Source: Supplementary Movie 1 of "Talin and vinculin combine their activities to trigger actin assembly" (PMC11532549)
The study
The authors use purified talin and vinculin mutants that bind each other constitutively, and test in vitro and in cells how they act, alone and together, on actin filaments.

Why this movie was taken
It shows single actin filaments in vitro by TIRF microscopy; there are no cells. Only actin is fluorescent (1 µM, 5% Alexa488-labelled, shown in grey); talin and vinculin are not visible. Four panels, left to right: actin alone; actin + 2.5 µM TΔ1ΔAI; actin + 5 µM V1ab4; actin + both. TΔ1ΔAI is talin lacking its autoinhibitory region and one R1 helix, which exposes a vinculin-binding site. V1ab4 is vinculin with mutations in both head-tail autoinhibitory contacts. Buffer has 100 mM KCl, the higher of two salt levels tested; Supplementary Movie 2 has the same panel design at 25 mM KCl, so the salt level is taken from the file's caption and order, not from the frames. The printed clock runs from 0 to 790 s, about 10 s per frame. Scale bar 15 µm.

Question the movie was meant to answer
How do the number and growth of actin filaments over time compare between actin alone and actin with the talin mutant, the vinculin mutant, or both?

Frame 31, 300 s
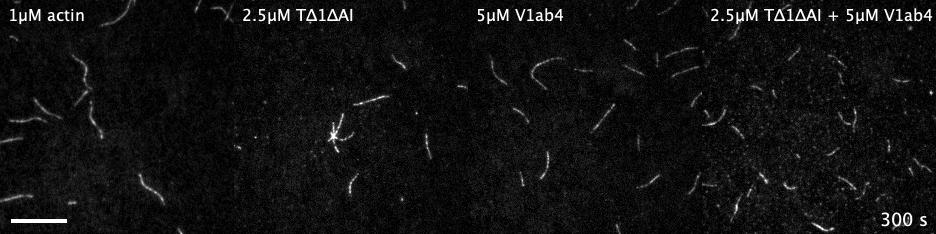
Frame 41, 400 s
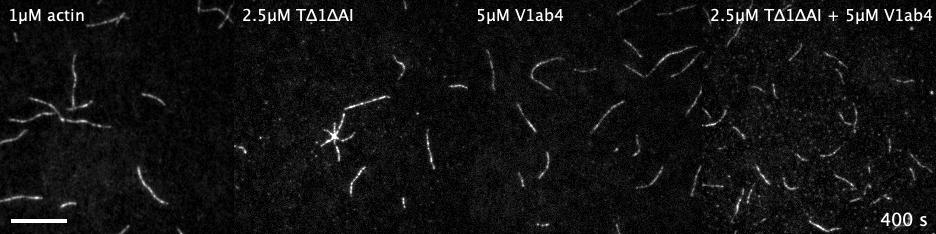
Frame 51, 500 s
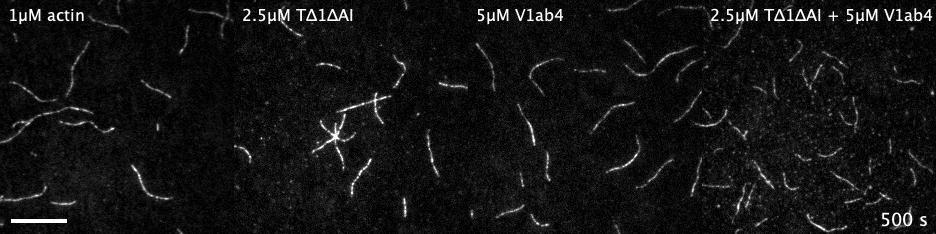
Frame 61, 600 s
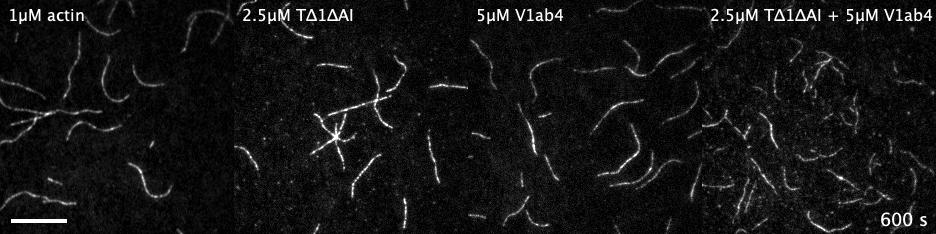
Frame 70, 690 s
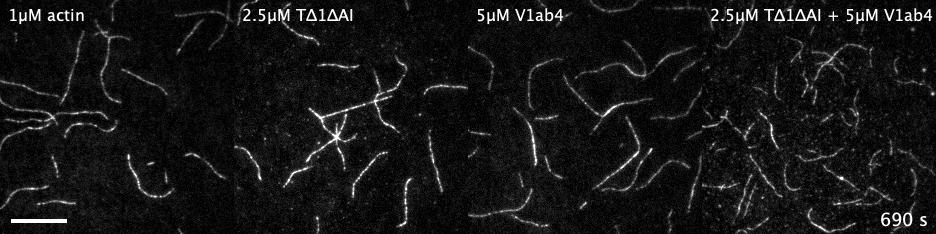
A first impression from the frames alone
A growing barbed end stops abruptly with talin alone and does not restart. Seen: from about 300 to 450 s this arm lengthens by roughly 4 µm, near 10 subunits per second by my reading of the close-ups. From about 450-470 s to the end its tip stays at nearly the same distance from the hub core, with a bright spot at the arrested tip. Over the same period the long rod in the same field keeps growing at close to the control pace, so monomer supply and salt cannot explain the stop. This corrects the summary's 'three growing barbed ends': one of them stops. Inference: the end was capped, became stuck to the surface, or was photodamaged. An arrest without vinculin matters because slow growth with both proteins has been treated as a property of the pair. A rare talin-only arrest could be the weak form of the same effect. Established: labelled filaments in TIRF can also pause or stop spontaneously through photo-induced damage, so one event is not proof.

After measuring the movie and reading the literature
One actin filament stops growing; cause not shown
With talin alone, one growing actin filament end stops at about 470 seconds and does not restart in the movie while neighbours keep growing, but a filament with no added protein also stops in a sister movie, so the stop cannot be credited to talin.

The question is whether a talin mutant, without vinculin, can stop an actin filament from growing. The deciding test, a matched arrest rate in actin alone at 100 mM salt and equal light dose, was not available with enough filaments; nor is talin visible. The cause is therefore untested.

In the talin-only panel six arms meet at a hub. Three have outer tips that do not move; three grow. That fits three crossing filaments, each with an inert pointed end and a growing barbed end (inference). The downward arm does what the first reader said: after drift correction it grows at 10.0 subunits/s until 470 s, then stays still to the end at 790 s (-0.2 subunits/s, scatter 0.09 µm), whatever threshold is used. It is 1 clear stop among 9 growing ends; another is likely. Isolated rods and the other hub arms grow, mostly at 8-12 subunits/s with short slowdowns, so neither salt nor monomer supply explains it. The tip stays sharp, so it has not simply left the illuminated layer. The bright end spot is dimmer than the shaft and stable, as expected from sparse labelling.

Across three movies 3 of 15 talin-only filaments clearly grow and then stop, though the Movie 2 one also seems to shorten, and Movie 3 uses a talin lacking ABD2. In Movie 1's actin-alone panel 0 of 4 cleanly tracked growing filaments stop for long. Both counts lean towards talin, as does the authors' statement that ABD1 blocks barbed ends at low salt. Against talin, an actin-alone filament in Movie 3 grows to about 13.8 µm, stops at roughly 510-540 s and stays so, with a similar end speckle. It was chosen by eye and is at 25 mM KCl. Actin-alone rods of constant length also exist, but were never seen to grow. The paper's bulk assay shows no capping by talin alone. So the reader's refutation test is met in kind, not in frequency.

The paper, in the parts read, neither reports nor counts talin-only arrests. Its talin kymograph shows unbroken growth and pause times are given only for the pair. A reviewer asked whether sticking causes pauses; the answer relied on earlier work and bulk agreement. Occasional barbed-end pauses, and their attribution to artefacts or side-binding proteins, are already in print (PMC4375888).

Verdict: a real, well-measured event, probably of an ordinary kind (0.6), with talin capping not excluded (0.25). The observation stands; the link to talin is not shown.

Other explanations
1. Talin-only barbed-end capping through exposed ABD1 (0.25). For: TΔ1ΔAI lacks the autoinhibitory modules; the authors state ABD1 blocks barbed-end growth at low ionic strength; clear growth-then-stop in 3 of 15 talin-only filaments kymographed over three movies (1 of 9, 1 of 3, 1 of 3); 0 of 4 in matched actin alone. Against: this movie is 100 mM KCl, bulk assays show no capping by talin alone, most ends grow at 8-12 subunits/s, and a stop also occurs without talin. The >320 s stop is longer than the pair's 116 s half-time, though one such event is not excluded (about 15% by the exponential; inference). The Movie 2 filament also appears to shorten after stopping (6.7 to 5.6 µm), so it is not a clean arrest. 2. Local sticking of the tip to the surface, a subset of the best guess: cannot be excluded, since talin is unlabelled; no fluorescent spot lay there. The down-left arm pauses about 480-540 s near a pre-existing spot, then resumes, which suits transient obstruction. 3. Growth continuing out of the TIRF layer: unlikely (0.03); the tip stays sharp and fixed. 4. Drift, frozen frames or threshold: excluded. 5. Monomer depletion or salt: excluded by growing neighbours.

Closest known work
Nearest opened: PMC4375888 (Crevenna 2015 eLife): barbed ends grow at constant velocity with occasional pauses; pausing probability rises with density of some side-binding/tethering proteins; it notes earlier TIRF studies saw pauses and put them down to artefacts, and discusses photo-dimerization. Same: an actin barbed end stops in TIRF with a side-binding protein present. Different: no talin, filaments tethered, pauses rather than a stop to the end of the movie. Also opened: PMC11532549 (source): pauses of the talin-vinculin pair; it says earlier work found ABD1 blocks barbed-end growth at low salt. Left as new: only an unreported stop with talin alone, cause unknown. Ciobanasu 2018, Kuhn and Pollard 2005 and Niedermayer 2012 were not found in the searches and are known only through these two papers. PMC4506460: opened for talin/vinculin, no match. PMC11117073 (IQGAP1 pauses plus-ends): abstract only.

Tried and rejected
Automated skeleton-length tracking in all four panels was rejected for pooled arrest frequencies: it returned the scale bar as a 'filament', and crossings, annealing and field edges broke tracks; its 'fraction slow' values are not used, only the four clean growing tracks in actin alone. No such filament in Movie 1 actin alone was kymographed. The lower right rod in the talin panel (0-3 subunits/s after about 620 s) lies about 8 px from the field edge and is likely, not certain. The idea that the bright end spot marks a capper was rejected. The up, up-right and right hub arms have fixed outer tips from about 150-200 s and fit the pointed ends of three crossing filaments (inference), so they were not counted. Movie 2's top-left talin filament was too unclear to score and is in the denominator as not stopped.

